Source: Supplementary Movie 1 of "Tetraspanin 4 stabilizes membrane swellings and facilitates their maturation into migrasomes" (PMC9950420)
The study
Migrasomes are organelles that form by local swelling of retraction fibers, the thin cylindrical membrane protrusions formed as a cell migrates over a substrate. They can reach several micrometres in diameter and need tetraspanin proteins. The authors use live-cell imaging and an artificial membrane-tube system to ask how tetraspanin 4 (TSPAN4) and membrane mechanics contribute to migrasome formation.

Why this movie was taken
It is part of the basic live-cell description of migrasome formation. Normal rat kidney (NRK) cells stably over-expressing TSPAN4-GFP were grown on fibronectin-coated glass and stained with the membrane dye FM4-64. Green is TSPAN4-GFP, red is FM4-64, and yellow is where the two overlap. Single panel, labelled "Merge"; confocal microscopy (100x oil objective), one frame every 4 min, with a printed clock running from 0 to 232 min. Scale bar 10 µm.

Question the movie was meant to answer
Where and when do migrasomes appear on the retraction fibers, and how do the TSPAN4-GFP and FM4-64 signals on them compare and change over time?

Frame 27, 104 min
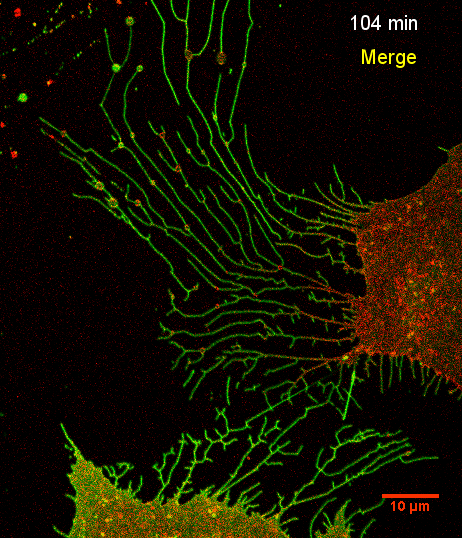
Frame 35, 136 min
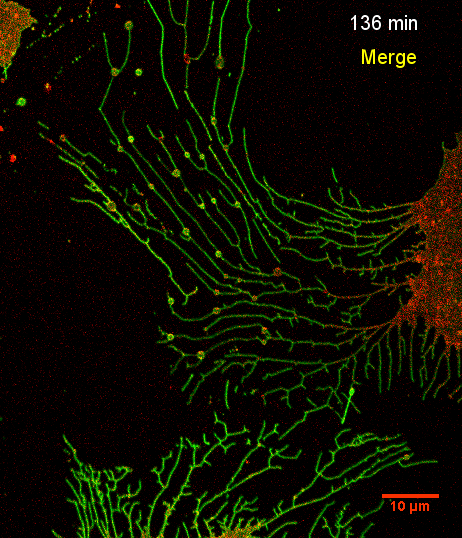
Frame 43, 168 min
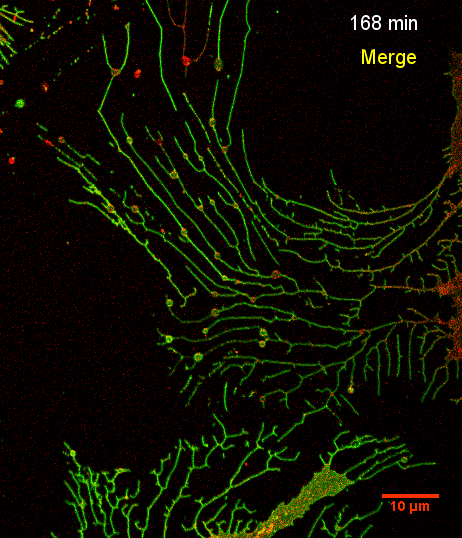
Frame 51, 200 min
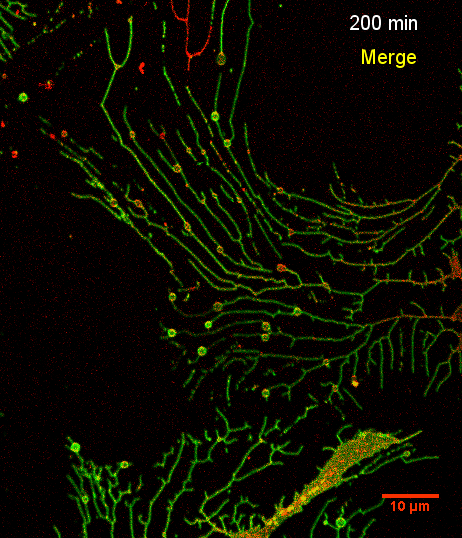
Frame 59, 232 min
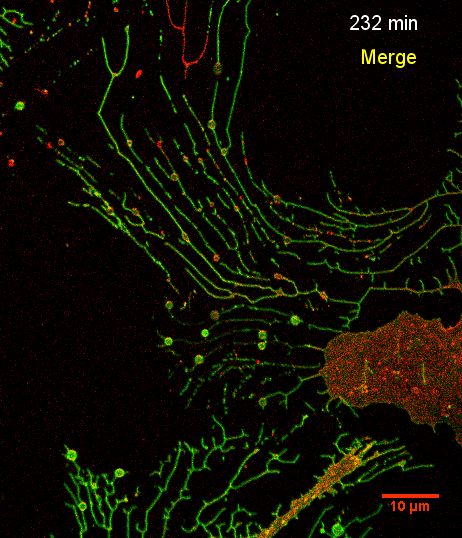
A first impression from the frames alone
One connected fiber network changes as a unit: TSPAN4-GFP falls first, then FM4-64 rises along all its arms and stays high for an hour. Seen: TSPAN4-GFP declines from about 128 min, FM4-64 rises along both arms and the stem at 164-172 min, the junction migrasome collapses, and the network remains FM4-64-rich to 232 min while adjacent fibers do not change. Inference: the sharp boundary suggests one continuous compartment opened and the dye reached the inner leaflet. The early TSPAN4-GFP loss needs another cause, such as slow lumenal acidification or proteolysis if GFP faces the lumen, or shedding of membrane. A two-stage failure of a sealed, cell-free fiber would be worth describing.

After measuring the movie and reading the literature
Cut-off cell fiber turns red as one
In one movie, one branched membrane fiber left behind by a cell was pinched off, lost about half of its green membrane-protein signal, and about 40 minutes later lost most of the rest within about two frames while a red membrane dye rose in its arms; a leak in a closed tube would explain the last step but was not tested.

As a cell crawls away it leaves thin membrane tubes, and swellings (migrasomes) grow on them. The first reader noticed one branched tube in Movie 1 turning from green to red as a unit. The observation is confirmed for that network, 1 of 1. The mechanism could not be tested: no lumenal protein, impermeant tracer or pH-insensitive tag was imaged.

At 128 min gaps open in the right arm and the lower stem. Around that time TSPAN4-GFP falls in all four segments measured, from about 100 to about 50 by 140 min, while FM4-64 does not change. GFP holds until 164 min, then falls to 7-15 by 172 min while FM4-64 rises about threefold in display units in the upper stem and two arms. The junction migrasome flares red and collapses. The red lasts to 232 min. It stops at the right-arm gap; in the lower stem it ends short of the gap because the last 12 pixels vanish. Pieces outside the gaps stay mostly green but dim slowly. Two unconnected fibers do not change at the transition; a third breaks into beads without reddening.

Coupled GFP loss and dye gain also occurs in a left-edge migrasome, a fiber segment and a detached migrasome in the same movie, making four events, chosen because they turned red. The early GFP halving occurs in only one of the four, so a general two-stage failure is not supported. Separation beforehand was timed in two of the four. In red-only movies, four migrasomes collapse and brighten (movies 2 and 3, including wild-type cells); one is a strong step and three are modest or gradual. No whole-network event was found in the four movies opened.

The best account of the second step is loss of membrane integrity in a closed compartment. Compaction could explain the small gains in single migrasomes, and energy transfer to the dye may deepen the GFP loss. The first drop is unexplained: acidification alone is disfavoured because GFP does not recover, and lateral flow of TSPAN4, seen more slowly on a nearby fiber, would need an unseen sink. A separate migrasome flipped in the same frame as the network, so a shared trigger remains open.

In what I read of the source paper (text, Fig. 1, supplementary captions, peer review by keyword) this is not reported; the images of Figs S1, S3 and S4 remain unopened. A review states that late migrasomes become permeable; its primary papers were not opened. What is left as new is a fiber network, in one movie and partly out of view, behaving as the unit.

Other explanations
None could be decided here. The percentages are judgements and can overlap.
(a) Compaction or membrane collapse brightens red without dye entry: possible for single migrasomes with small gains; less likely for the fiber arms, which keep their path while red triples. 20% for step 2.
(b) FRET from GFP to FM4-64: could add to the second GFP loss; cannot explain the first (no red change). 30% as a contributor; no direct FM4-64/GFP test found.
(c) Lumen acidification for step 1: fits no dye change. Against pH alone: opening to neutral medium should restore GFP, yet it falls further. 25%.
(d) Lateral drainage of TSPAN4-GFP to an off-field sink: a nearby fiber falls 101 to 63 by 120 min and recovers to 105 by 164 min as its junction and tip migrasomes dim. But that loss took over an hour, not about 16 min, and no sink is seen. 35%.
(e) Proteolysis with later release of cleaved GFP: fits step 2 only. 15%.
(f) Membrane shedding: red does not fall with GFP. 10%.
(g) Bleaching, focus, display: do not explain it, since neighbours in the same frames do not change.
(h) Shared trigger: a separate migrasome roughly 8 micrometres away flips in the same frame (168 min), which counts against a purely compartment-specific cause. With four events one coincidence has a chance of roughly 10%. Open.

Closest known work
Nearest: PMC12408842 (opened by keyword): migrasomes 'develop membrane permeability during late stages of biogenesis', role unclear. Same: late leakiness. Left as new: one cut-off fiber network, not a migrasome, changing as a unit, and its early GFP fall.
PMC9786993 (opened by keyword): mature migrasomes can rupture or become leaky. Differs: no fiber compartment or dye/GFP timing in the passages read.
PMC9023195 (opened by keyword): migrasomes rupture and release contents; calls for study of the mechanism.
PMC6389894 (opened): WGA labels migrasomes; no leak described.
PMC5674152 (abstract only): fibers break and migrasomes detach.
The primary papers cited for leakiness (refs 28 and 53 of PMC12408842) were not opened, so the closest experiment may be there.

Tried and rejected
Bleaching, focus, display scaling, repeated frames. Breakage alone as the cause of reddening: N1 breaks without red. A general two-stage sequence: 3 of 4 events lack it. TSPAN4-GFP overexpression as a requirement for collapse with brighter red: one wild-type case in movie 2, weak because the movie's background fluctuates. The step detector returned 67-110 candidates per movie; eight were viewed and four accepted, the rest being moving cells, new swellings or the scale bar, so no rate is claimed. Of the four accepted, movie 3 frame 44 is a clear step (26 to 73); frame 43 (46 to 68, then 56-59, saturated) and frame 35 (40 to 60) are modest; movie 2 frame 48 is gradual (39, 53, 56, 76).

